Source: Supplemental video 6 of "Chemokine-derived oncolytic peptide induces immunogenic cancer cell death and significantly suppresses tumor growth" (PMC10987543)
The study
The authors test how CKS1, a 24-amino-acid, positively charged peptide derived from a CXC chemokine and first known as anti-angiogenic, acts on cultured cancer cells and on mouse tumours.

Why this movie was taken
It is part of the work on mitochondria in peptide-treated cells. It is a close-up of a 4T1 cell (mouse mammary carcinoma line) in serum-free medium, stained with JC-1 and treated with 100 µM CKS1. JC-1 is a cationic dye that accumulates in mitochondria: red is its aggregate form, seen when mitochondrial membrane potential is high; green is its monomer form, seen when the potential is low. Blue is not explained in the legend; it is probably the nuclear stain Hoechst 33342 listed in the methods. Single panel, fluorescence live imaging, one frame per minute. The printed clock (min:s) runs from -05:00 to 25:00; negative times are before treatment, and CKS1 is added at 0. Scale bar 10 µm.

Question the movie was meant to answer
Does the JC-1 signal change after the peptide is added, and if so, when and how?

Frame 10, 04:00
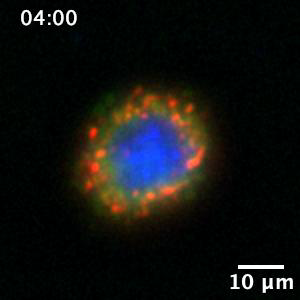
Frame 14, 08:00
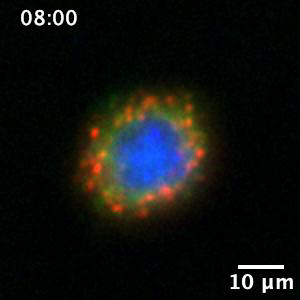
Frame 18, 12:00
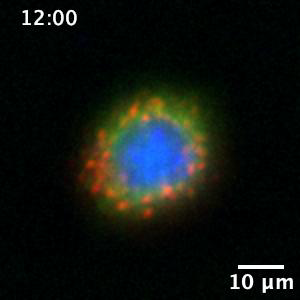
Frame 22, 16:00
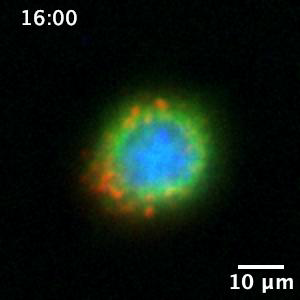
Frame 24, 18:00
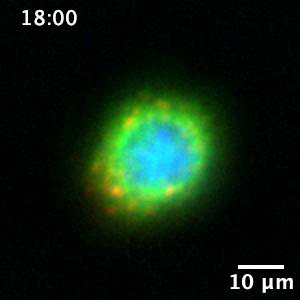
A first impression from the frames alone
Aggregate loss and monomer gain do not balance in time: early loss is nearly silent in monomer, then monomer surges. Seen: aggregate signal falls noticeably by 04:00-08:00 (about 30% lower by 08:00-12:00 in the earlier measurements) with little monomer gain. Between 14:00 and 20:00 monomer then rises strongly around and over the nucleus, although many mitochondria had already dimmed. Established: JC-1 equilibrates slowly and its two forms differ in brightness, so exact balance is not expected. Inference: early dye may leave the cell, bleach or fall out of focus. The late surge may include extra monomer brightness from relief of self-quenching, from loss of energy transfer to aggregates, from dye binding to cytoplasmic membranes, or from further dye entry after a plasma-membrane change. The second phase may therefore be a change in dye handling as well as more mitochondrial depolarisation.

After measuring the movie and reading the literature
Dye fades first, then floods the cell
In one peptide-treated cancer cell both colours of a mitochondrial dye faded together for about two minutes, and at 13-20 minutes the green form flooded the cell while the remaining red mitochondria dimmed; one other cell in the same dish clearly repeated the late step, and most did not.

First, the limits. The files hold no vehicle, FCCP or untreated JC-1 movie and no plasma-membrane voltage dye, so every cause named here is untested. The close-up is one cell, and video 7 is the wide view of the same recording.

In that cell the imbalance is real, with one correction. Between -1 and 2 min both forms fall, red by about 22% and green by about 26%: the early phase is a joint loss, not a silent one. From 2 to 8 min red falls while green is flat. From 8 to 13 min red is flat while green climbs and moves from granules into a diffuse pattern over the nucleus. From 13 to 20 min green doubles. Red falls a second time, by about a third, in the same minutes; the two rates go together from 8 to 21 min (r 0.79), though not over the whole record (r 0.18). The surge is therefore not a purely late dye effect after the mitochondria have finished dimming.

Other cells narrow the claim. Of 47 regions, 3 gain more than 15% green from 12 to 21 min, and in 2 of them, this cell included, red falls strongly too. With unclipped pixels, 1 of 31 other measurable regions has the delayed coupled surge. Others brighten without lag or not at all. The joint early fall is not general either: 26 of 47 regions lose red, but only 3 of 31 lose 10 or more green units by 2 min. Fig. 4C, with 25 cells near one ratio at 25 min, suggests a more general late switch than I count; heavy clipping in video 7 may hide it.

The sudden greening of cells at 0 min in video 7 is largely a background offset: the same cell, matched between videos, keeps a similar green slope but jumps in offset.

The best account is an early loss of unknown cause (medium disturbance is the simplest, since debris is swept away in that frame), then late release of dye from failing mitochondria, brighter as free monomer. A plasma-membrane contribution is plausible: Fig. 3D calcein loss starts near 15 min and the video 4 cell bursts near 22 min. Against it, most regions in video 5 lose calcein later (56% by 25 min), and this cell shows no blebs.

The paper reports a rapid switch and plots only the ratio. That JC-1 depends on plasma-membrane handling and that its monomer signal is unstable are known. I rate this a new case of a known limitation of the dye, of modest interest.

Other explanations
1) Ordinary JC-1 chemistry (unequal brightness, self-quenching, slow equilibration) with no membrane event: about 0.45 as the whole account of the late surge. For: surge coupled to red loss. Against: green rises from 8 to 13 min with flat red. Test needed: FCCP under the same settings; cannot be run.
2) Addition or medium disturbance for the early fall: about 0.45. For: red debris is swept away in the frame of addition, the nuclear centre shifts about 19 px by 6 min, and the joint fall is not general. Against: fall continues for 2-4 min with steady blue. Test needed: vehicle movie; none exists.
3) Bleaching: about 0.1 for the early fall. Against: red does not fall over five pre-treatment frames.
4) Focus or local shape change: about 0.15. For: falling blue texture. Against: steady blue sum.
5) Background processing: about 0.1 for the close-up. Matching the same cell in both videos gives a fairly constant green slope (about 3.1-3.7) but an offset that jumps by about 52 close-up units at frame 6 and about 13 at 9 min and follows wide-field green haze from 0 min (r -0.85; a single central patch gave only -0.61). Inference: the close-up is background-subtracted and video 7 is not, so the sudden greening of cells at 0 min in video 7 is largely an added offset.

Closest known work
Nearest: PMC10987543 (source, opened): the same cell and the late ratio jump. Left as new: separate red and green time courses of one cell, with a joint early fall and late coupling seen in 2 of 47 regions.
PMC6073605 (opened in passages): JC-1 signal depends on plasma-membrane efflux by P-gp as well as mitochondrial potential. Same: plasma-membrane dye handling confounds JC-1. Differs: transporter, no peptide, no such time course.
PMC11083894 (opened in passages): JC-1 monomer is diffuse and variable, and drifts on repeated imaging. Differs: no treatment.
PMC4694939 (opened in passages): oncolytic peptide LTX-315 dissipates mitochondrial potential (CMTMRos, 6 and 24 h). Differs: other dye, hours not minutes.
PMC4741498 (abstract only): LTX-315, rapid membrane disruption and mitochondrial distortion.

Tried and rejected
- Bleaching or gross defocus as main cause.
- A separate gain for pre- and post-treatment frames of one video: green slope between videos hardly changes at addition. A change shared by both videos is not tested by this.
- Greening of cells at 0 min in video 7 as biology: largely offset.
- A general two-phase rule: 2 of 47 regions for the late coupled step.
- A general coupling of green gain to red loss: r is 0.75-0.81 in (305,190), (876,550) and (257,579), but 0.29 in (351,165), 0.09 in (251,369) and -0.73 in (497,584).
- Exact match with calcein loss: Fig. 3D fits, my count in video 5 is later.
- Per-cell green including clipped pixels: shared jitter; replaced by unclipped-pixel steps.
- Ten literature searches (32-34 are the nine used; one left unused) gave no direct match; they cover titles and abstracts only.

